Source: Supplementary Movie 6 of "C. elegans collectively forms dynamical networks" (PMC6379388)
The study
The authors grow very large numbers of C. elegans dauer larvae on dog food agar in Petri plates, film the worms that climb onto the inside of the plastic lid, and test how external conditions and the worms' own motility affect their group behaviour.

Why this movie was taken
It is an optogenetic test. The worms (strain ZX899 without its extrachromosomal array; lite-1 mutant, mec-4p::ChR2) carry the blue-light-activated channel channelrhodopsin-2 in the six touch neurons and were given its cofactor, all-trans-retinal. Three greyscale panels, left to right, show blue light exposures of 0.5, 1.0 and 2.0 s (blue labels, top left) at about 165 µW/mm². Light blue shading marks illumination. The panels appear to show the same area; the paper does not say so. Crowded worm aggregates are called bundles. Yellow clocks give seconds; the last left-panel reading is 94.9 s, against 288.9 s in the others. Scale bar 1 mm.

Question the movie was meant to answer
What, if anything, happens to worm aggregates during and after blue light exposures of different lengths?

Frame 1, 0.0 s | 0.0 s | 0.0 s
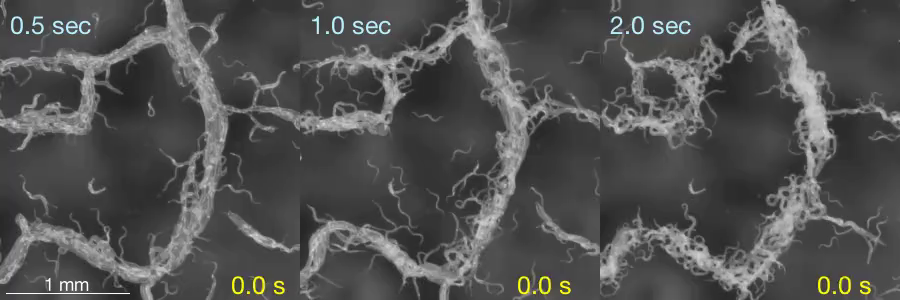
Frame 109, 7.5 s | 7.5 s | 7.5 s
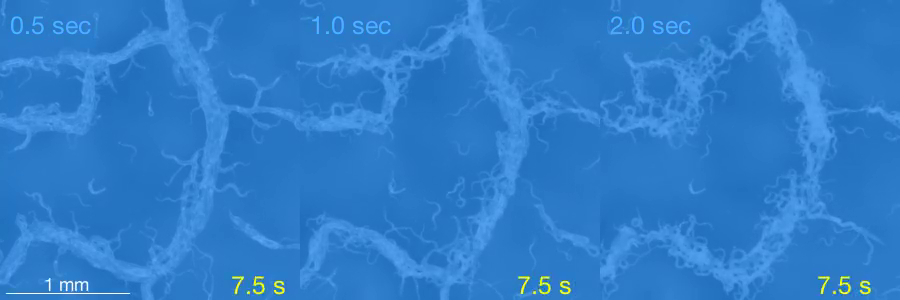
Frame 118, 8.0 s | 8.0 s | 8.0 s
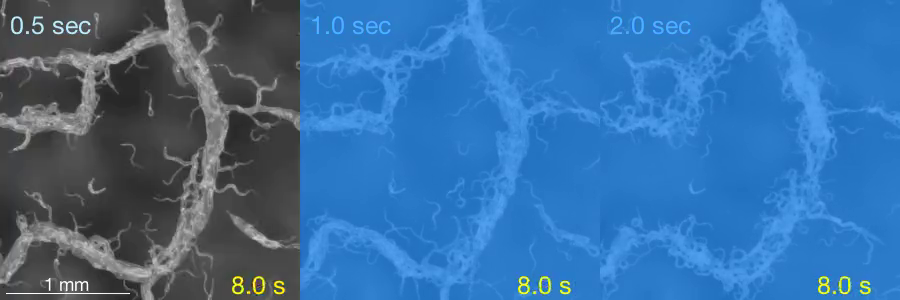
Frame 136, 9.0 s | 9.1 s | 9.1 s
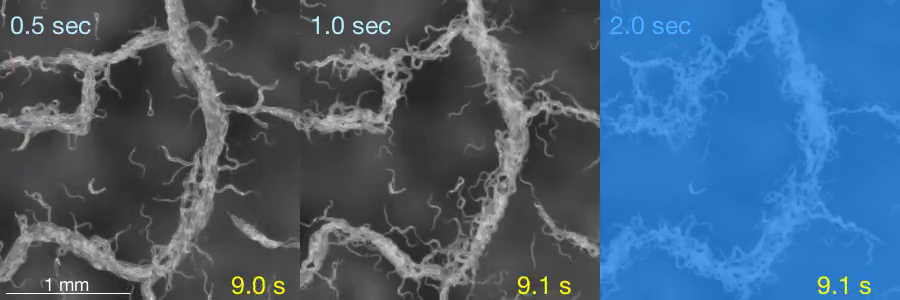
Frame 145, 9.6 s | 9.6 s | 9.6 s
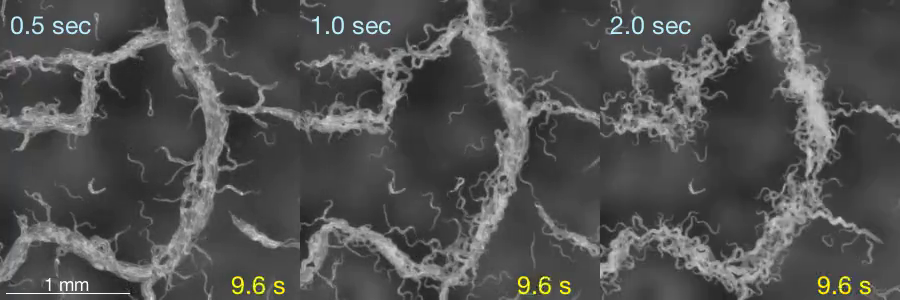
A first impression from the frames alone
The aggregate may carry a memory of earlier flashes, so apparent dose dependence could be accumulated exposure. Frames: the same landmark worm and network layout recur. The 1.0 s end state (open looped frame on the left branch, compact upper trunk, looped lower trunk, strand at lower right) closely resembles the 2.0 s start state. Loops are rare at the 0.5 s start, more common at the 1.0 s start and abundant at the 2.0 s start. Inference: the trials were probably run in that order on one network, and each flash left it looser and easier to break. That would be hysteresis in a living material, and would mean 2.0 s of light alone might not be enough to disperse a fresh bundle.

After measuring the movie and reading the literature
Three light doses, one increasingly loosened worm network
In this one film the three light doses were evidently given one after another to the same patch of worms, which was looser before each longer flash, so the lasting effect of dose cannot be separated from history or elapsed time; whether earlier flashes caused the loosening is untested.

What cannot be tested comes first. No file shows a naive bundle given one 2.0 s flash, a reversed order, timestamps, or a long unilluminated control with retinal. Whether earlier flashes caused the loosening, and whether a looser network breaks more easily, is therefore untested.

What is seen concerns one network in three trials. The paper reads the trials as a dose series: no obvious change, temporary loosening, dispersal. An immobile worm lies at the same pixel in 3 of 3 panels and the blurred background matches. At 2 of 2 junctions the end of one trial best resembles the start of the next, 0.35 and 0.43 against 0.27 or less for non-adjacent states. Decorrelation suggests unfilmed gaps of one to two minutes (inferred). Starting states were unequal: 14, 30 and 52 loops, and alignment falling from 0.54 to 0.42. Lasting outcome is thus confounded with history and time in this movie. The passages, Figs 2 and 3 and supplement searches do not mention it; Figs 1 and 4 were not opened.

The stronger claim, that each flash loosens the network, is only partly supported. Loops did not step up at each flash. By hole counts they were back at baseline when the 0.5 s film ended, though a stricter counter rose from 5.0 to 8.5. In the 1.0 s trial a dip and late rise appear at 2 of 3 thresholds but not on the stricter counter. Movie 7 shows late coiling more clearly: bundles realign, then loops rise from 16 to 51 (1 of 1 movie). The 2.0 s trial spreads again about two minutes after its flash. A delayed after-effect of touch-neuron activation fits, and so does slow drift such as drying. The no-retinal control is flat (1 of 1) but lasts only 134 s on another plate.

Two tests of easier breaking were negative, both weak. With equal light to about one second, the 1.0 and 2.0 s panels had changed equally, and loop-rich spots did not lose more worms. Dose seems to matter early, motion rising 1.3-, 1.6- and 2.1-fold from baseline in one flash each, yet bundle retention at 93 s was the same for all three.

The nearest opened work, PMC6162336, reports minutes-long arousal from touch neurons but no significant enhancement of a second tap. What remains new is the design confound and a possible late coiling of bundles; hysteresis is a hypothesis.

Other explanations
(1) Slow drift (humidity on the stage, temperature, imaging lamp), about 40%. For: loosening occurred in the dark and in the unfilmed gap, not at the flashes; bundles also shifted in the 0.5 s trial (share of original bundle still occupied 0.82 at 93 s). Against: flat for 134 s without ATR, on another plate.
(2) Pure dose effect, start states incidental, about 15% as the whole story. For: early motion relative to each panel's own baseline is 1.27x, 1.63x, 2.07x (n=1 flash each), and divergence follows light-off. Against: at 93 s bundle retention is the same for all doses (0.82, 0.84, 0.82), and order tracks dose perfectly.
(3) Accumulated exposure is required and 2.0 s would not disperse a fresh bundle: about 20%, overlapping the above. Movie 7's fresh bundles look largely intact 2 s into mild light, loosen by 4-7 s and are arborised by 11.6 s. At 50 uW/mm2 these equal about 0.6, 1.2-2.1 and 3.5 s at 165 uW/mm2 if only total light matters, which is untested. Neither refutes nor proves it.
(4) Mislabelled panels or another order: under 3%.
(5) Habituation predicts weaker later responses; not seen.
Shares for 2 and 3 concern the response, not the cause of loosening.

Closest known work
Nearest opened: PMC6162336 (opened, passages read). Taps to touch neurons cause dose-dependent locomotor arousal lasting minutes via FLP-20 and sensitise ASH responses; a second tap was not significantly enhanced. Same: minutes-long after-effect of touch neurons. Differs: individual worms, taps, no aggregates; it speaks against same-modality sensitisation.
PMC6379388 (source; opened, passages read): same data, read as dose dependence and recovery.
PMC10523214 (opened, passages read): worm blobs as active entangled matter; other worms; no flash-history effect in the passages.
PMC3750945 (not opened, search abstract): tap habituation, opposite direction.
Left as new: the sequential-trial confound in this movie and a possible late coiling of bundles. Searches 26-28, 31-34 and 38 found no report of either; coverage is limited to titles and abstracts.

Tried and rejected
Against or neutral: (a) local test, loop-rich tiles vs later loss: no relation in 3 of 3 panels after brightness correction, except a marginal trend in the 0.5 s panel at 90 s (partial rho -0.27, p=0.07). (b) Dose-matched change: at 0.5 s the 2.0 s panel changed slightly more than the 1.0 s panel (1-r 0.026 vs 0.014; baselines 0.022 vs 0.018), at 1 s equal; limited by overlay contrast of about 0.31 and every 8th frame kept. (c) Bundle retention at 93 s equal across doses. (d) Coherence shows no trend through the 1.0 s trial. (e) Loop trends within trials disagree between counters. (f) Movie 2: isolated worms, uninformative on coiling. (g) Movie 3 decoded, not analysed. The frozen left panel after 94.9 s was excluded.

